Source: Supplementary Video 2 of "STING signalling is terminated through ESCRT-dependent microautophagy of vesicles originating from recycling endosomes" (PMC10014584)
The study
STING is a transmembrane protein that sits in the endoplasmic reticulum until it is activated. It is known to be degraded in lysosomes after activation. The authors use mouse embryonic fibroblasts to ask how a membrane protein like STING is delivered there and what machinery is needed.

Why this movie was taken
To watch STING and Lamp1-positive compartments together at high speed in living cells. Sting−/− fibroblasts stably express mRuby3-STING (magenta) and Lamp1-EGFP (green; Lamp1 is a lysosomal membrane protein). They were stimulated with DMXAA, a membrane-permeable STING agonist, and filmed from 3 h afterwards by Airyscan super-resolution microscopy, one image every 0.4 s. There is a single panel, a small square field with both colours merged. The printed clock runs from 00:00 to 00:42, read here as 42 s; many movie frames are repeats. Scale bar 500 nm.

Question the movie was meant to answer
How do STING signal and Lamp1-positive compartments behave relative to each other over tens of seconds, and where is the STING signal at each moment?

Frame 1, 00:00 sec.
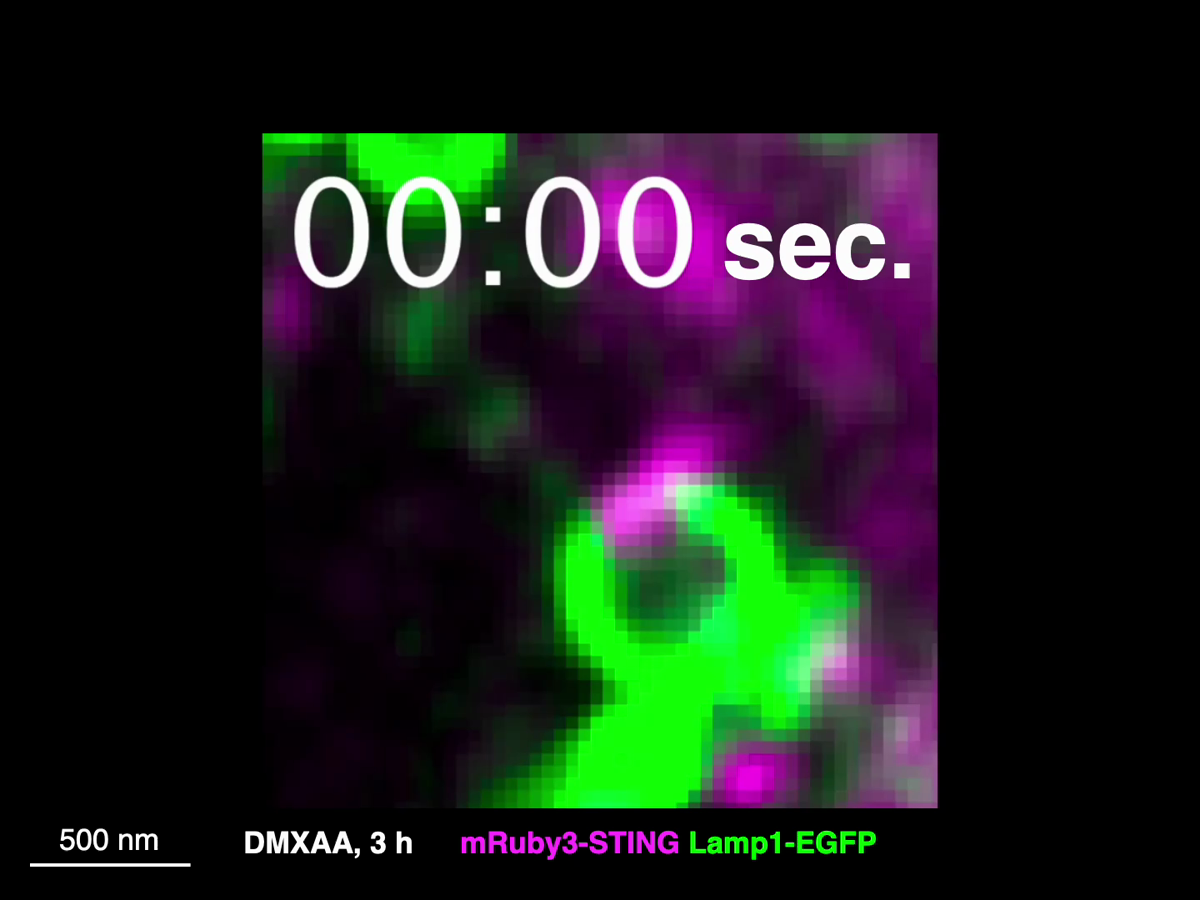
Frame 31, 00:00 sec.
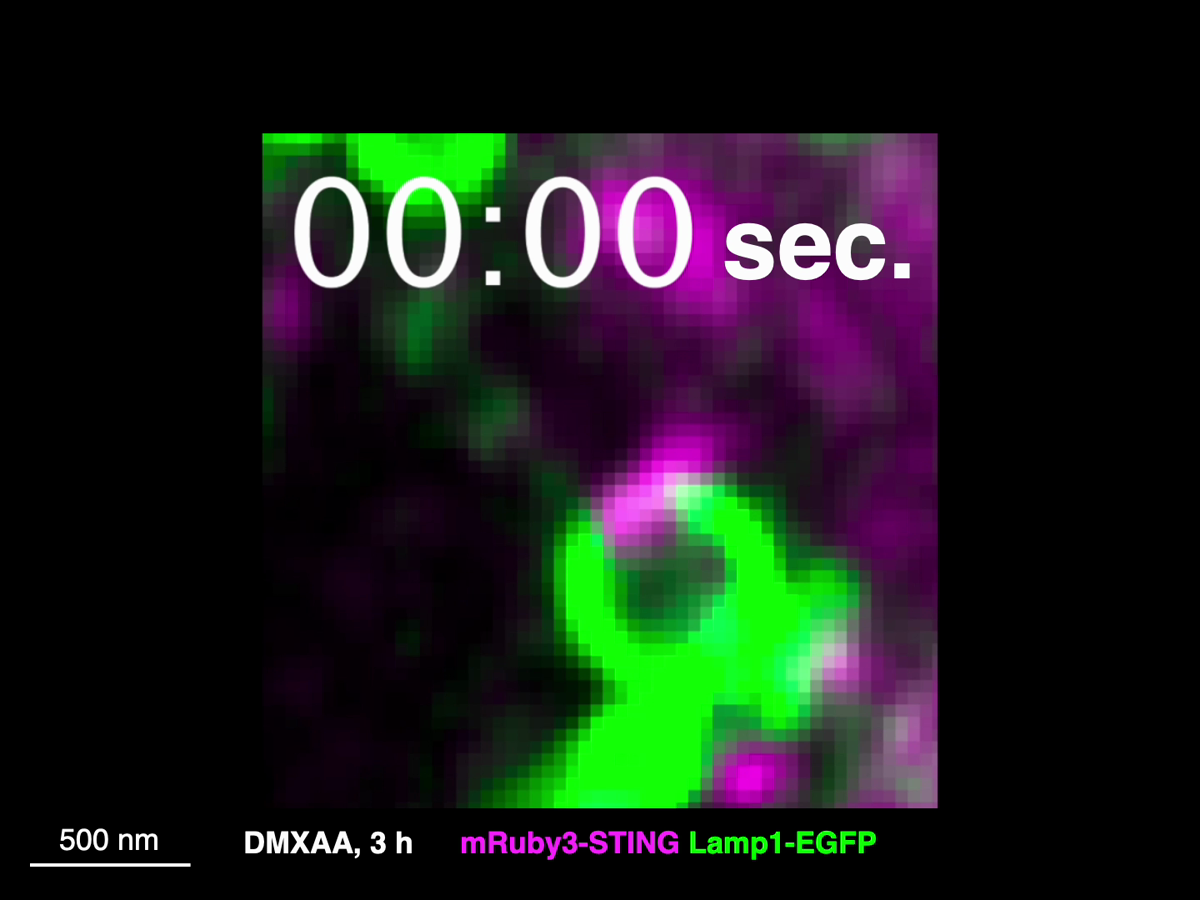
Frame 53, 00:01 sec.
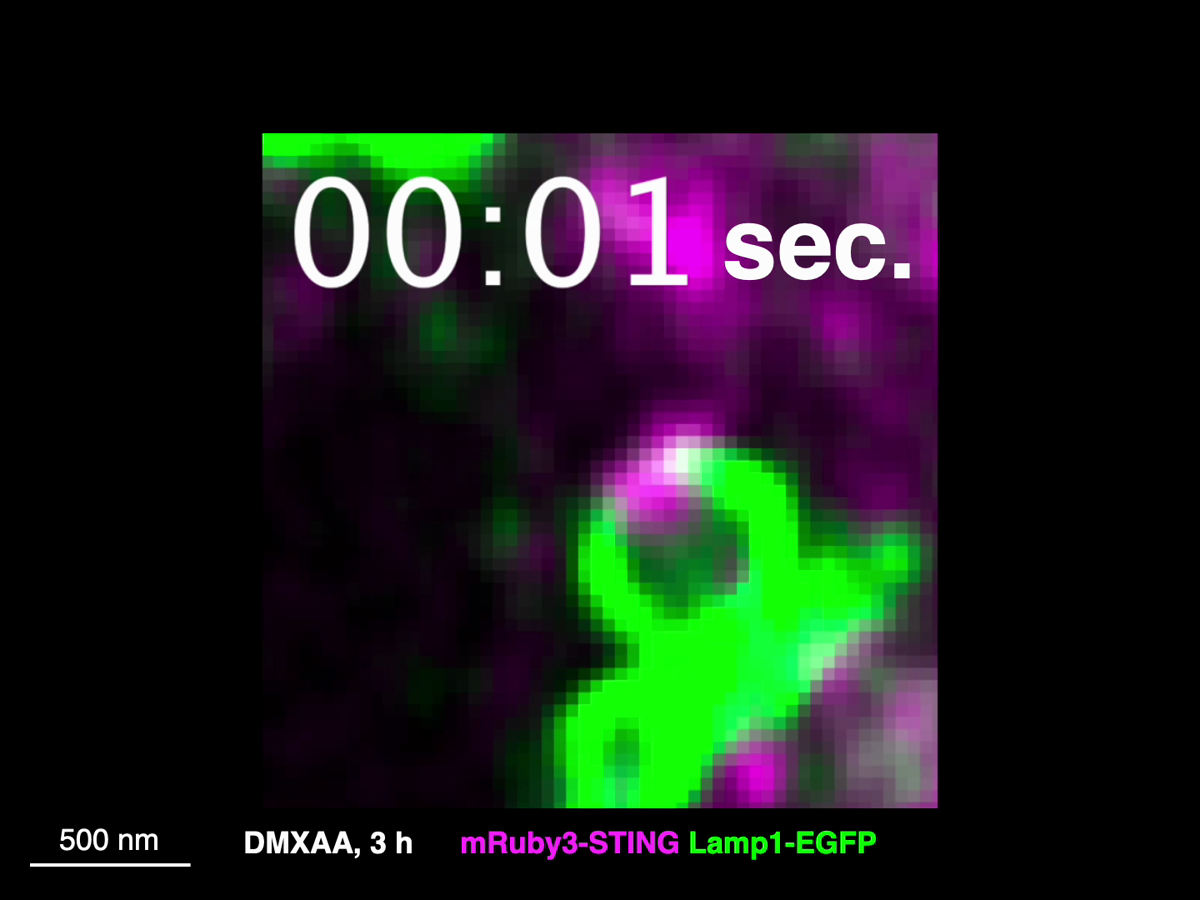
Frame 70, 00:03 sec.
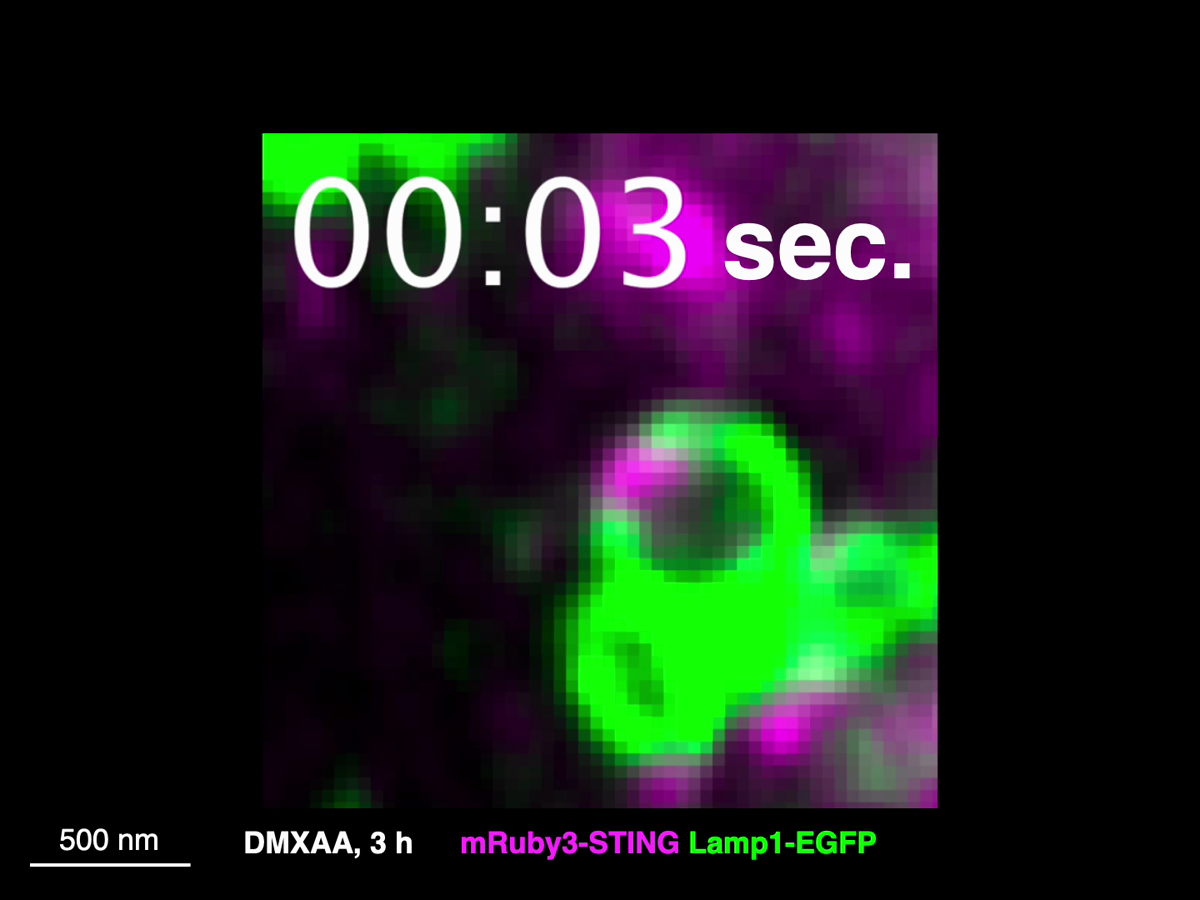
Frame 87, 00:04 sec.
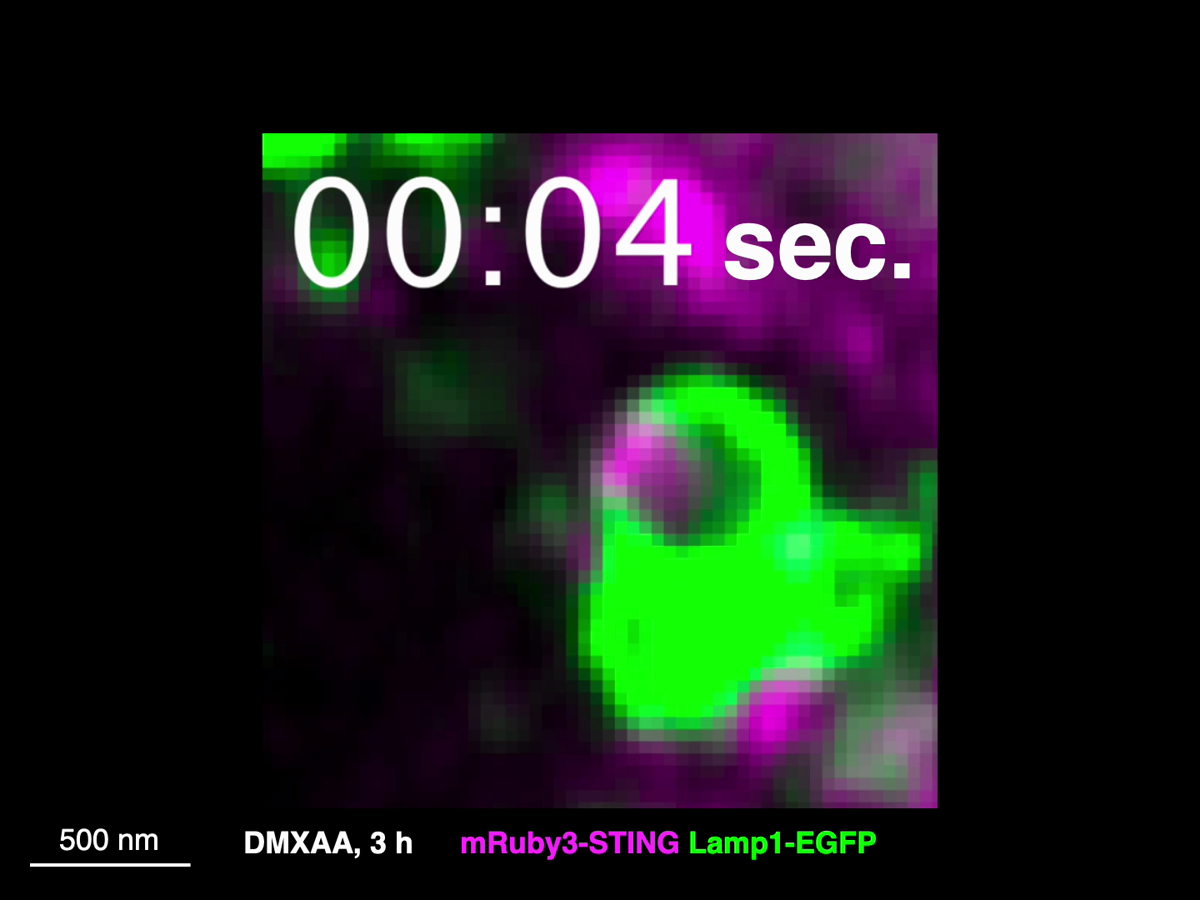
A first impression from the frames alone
A Lamp1-poor stretch of rim travels with the STING cap. Seen: wherever the cap sits for about 35 s, the strong Lamp1 rim is interrupted or pale, and gap and cap move together around the ring. Established: a real hole would leak lysosomal contents, so membrane should continue there. Inference: the docking membrane may exclude Lamp1, as a specialised domain or a STING-rich patch that crowds it out, or may be indented out of the plane. If this domain is what folds inward, it would explain why the enclosed STING has no obvious Lamp1 shell.

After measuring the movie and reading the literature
Lysosome rim marker thins under docked STING
On the one lysosome filmed, the Lamp1 marker in the rim is strongly reduced where a clump of the immune protein STING sits, and this pale stretch moves with the clump until the rim closes and STING is seen inside; why Lamp1 is reduced was not tested.

This is one lysosome in one movie, and the tests that would show the cause (a second membrane marker, a leak marker, unsaturated volumes, many caps) cannot be run on it. Of the paper's three live examples, only this one shows an evident gap; the other two look essentially closed by eye.

Within this event the observation holds. A ring-shaped lysosome carries a STING cap for about 35 seconds before STING appears inside. In 90 of 90 images up to 36 s, Lamp1 at the cap was below the rest of the rim: median 111 of 255 against a saturated 255, with the lumen at 93. Gap and cap were a median 7.6 degrees apart while the gap travelled over 100 degrees. With slow drift removed they still covaried, best at zero lag, though errors in the tracked centre add to that. After 36 s the gap largely fills, with STING inside a closed ring.

Several measurements limit the claim. Between 15 and 24 s the rim is pale rather than open. The gap, about 143 nm and near the resolution limit, covers about a third of the STING arc, and their widths do not correlate. Depth follows STING brightness over the movie but hardly from image to image. Display clipping hides weak STING under bright Lamp1, exaggerating the anticorrelation. The reverse effect is small in the conversion tested, so the gap is in the image, but its true depth is unknown.

What it means cannot be told. STING lies in the line of the rim, early on about 50 nm inside it; at 15-24 s a faint Lamp1 line lies just inside STING. That fits a continuous membrane pushed inward or tilted, which I favour. No inner line is visible before 15 s, so a membrane patch truly poor in Lamp1 remains possible. A lasting hole is unlikely.

The authors evidently saw it. Fig. 2c, made from this event, draws the dark ring broken under STING, bridged by a pale inward arc that moves between time points, then a closed ring with pale shells inside. The passages I read do not state, measure or explain the reduction. What is new here is only the measurement.

In yeast, vacuolar domains that exclude a resident protein engulf lipid droplets. In mammalian cells, a 2024 paper cites earlier exclusion of LAMP1 from microautophagy yet finds tagged LAMP1 in internal vesicles. The gap is real here and already drawn; exclusion is an open hypothesis of modest interest.

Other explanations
1. True Lamp1-poor domain, by exclusion or crowding (about 22%). For: deep gap, no inner ridge early, depth follows STING brightness over the movie, authors draw the contact membrane and internal shells pale. Against: gap is much narrower than the STING arc and their widths do not correlate; brightest STING sometimes overlies stronger Lamp1; 2 of 3 live examples show no evident gap; tagged LAMP1 enters intralumenal vesicles in another mammalian microautophagy. Missing: second marker.
2. Open pore or rupture (about 3%). For: looks like a gap. Against: would have to last about 35 s and then close. Missing: leak marker.
3. Optical or display effect: colour conversion, EGFP-to-mRuby3 energy transfer, movement between channels (about 10%). For: clipping is real. Against: the conversion tested does not fill the gap, green and magenta coexist elsewhere. Energy transfer and channel timing were not tested.
4. Existing cleft between this ring and a neighbouring Lamp1 compartment. Not excluded; at 34-35 s the cap lies in such a cleft. Counted with the geometric explanation above.

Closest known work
Nearest: PMC10014584 (opened; the source). Same event, pale arc drawn in Fig. 2c. Left as new: only the numbers for depth, co-movement and closure in this one lysosome, and the untested idea of a domain.
PMC5462540 (opened): yeast vacuole raft-like domains exclude Vph1 and engulf lipid droplets; same principle, different organism, cargo and lipid basis.
PMC11151102 (opened): mammalian stress-induced microautophagy; says LAMP1 was earlier reported excluded from selective turnover (Lee et al. 2020, not opened), yet finds tagged LAMP1 in intralumenal vesicles; no cargo docking or rim gap in the passages read.
PMC12934144 (opened in part): review covering STING microautophagy and vacuolar microdomains; passages returned do not mention a Lamp1 gap.
PMC10776997 (not opened; abstract): vacuole phase separation needed for micro-lipophagy.

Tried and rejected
First crop was off-centre and the first tracker returned nothing; both redone. Rejected: that the gap is only a colour-mixing effect. Weakened: that gap and cap share only a slow trend (detrended peak at lag 0), though shared centre jitter limits this. Came out against an exclusion domain: gap width does not follow STING arc width (rho -0.01), image-to-image depth barely follows brightness (-0.20, p 0.066). Not done: quantifying a second STING contact or the still series. True fractional Lamp1 loss cannot be measured because the rest of the rim is saturated. Five literature searches surfaced no paper naming a Lamp1 gap at STING contacts.

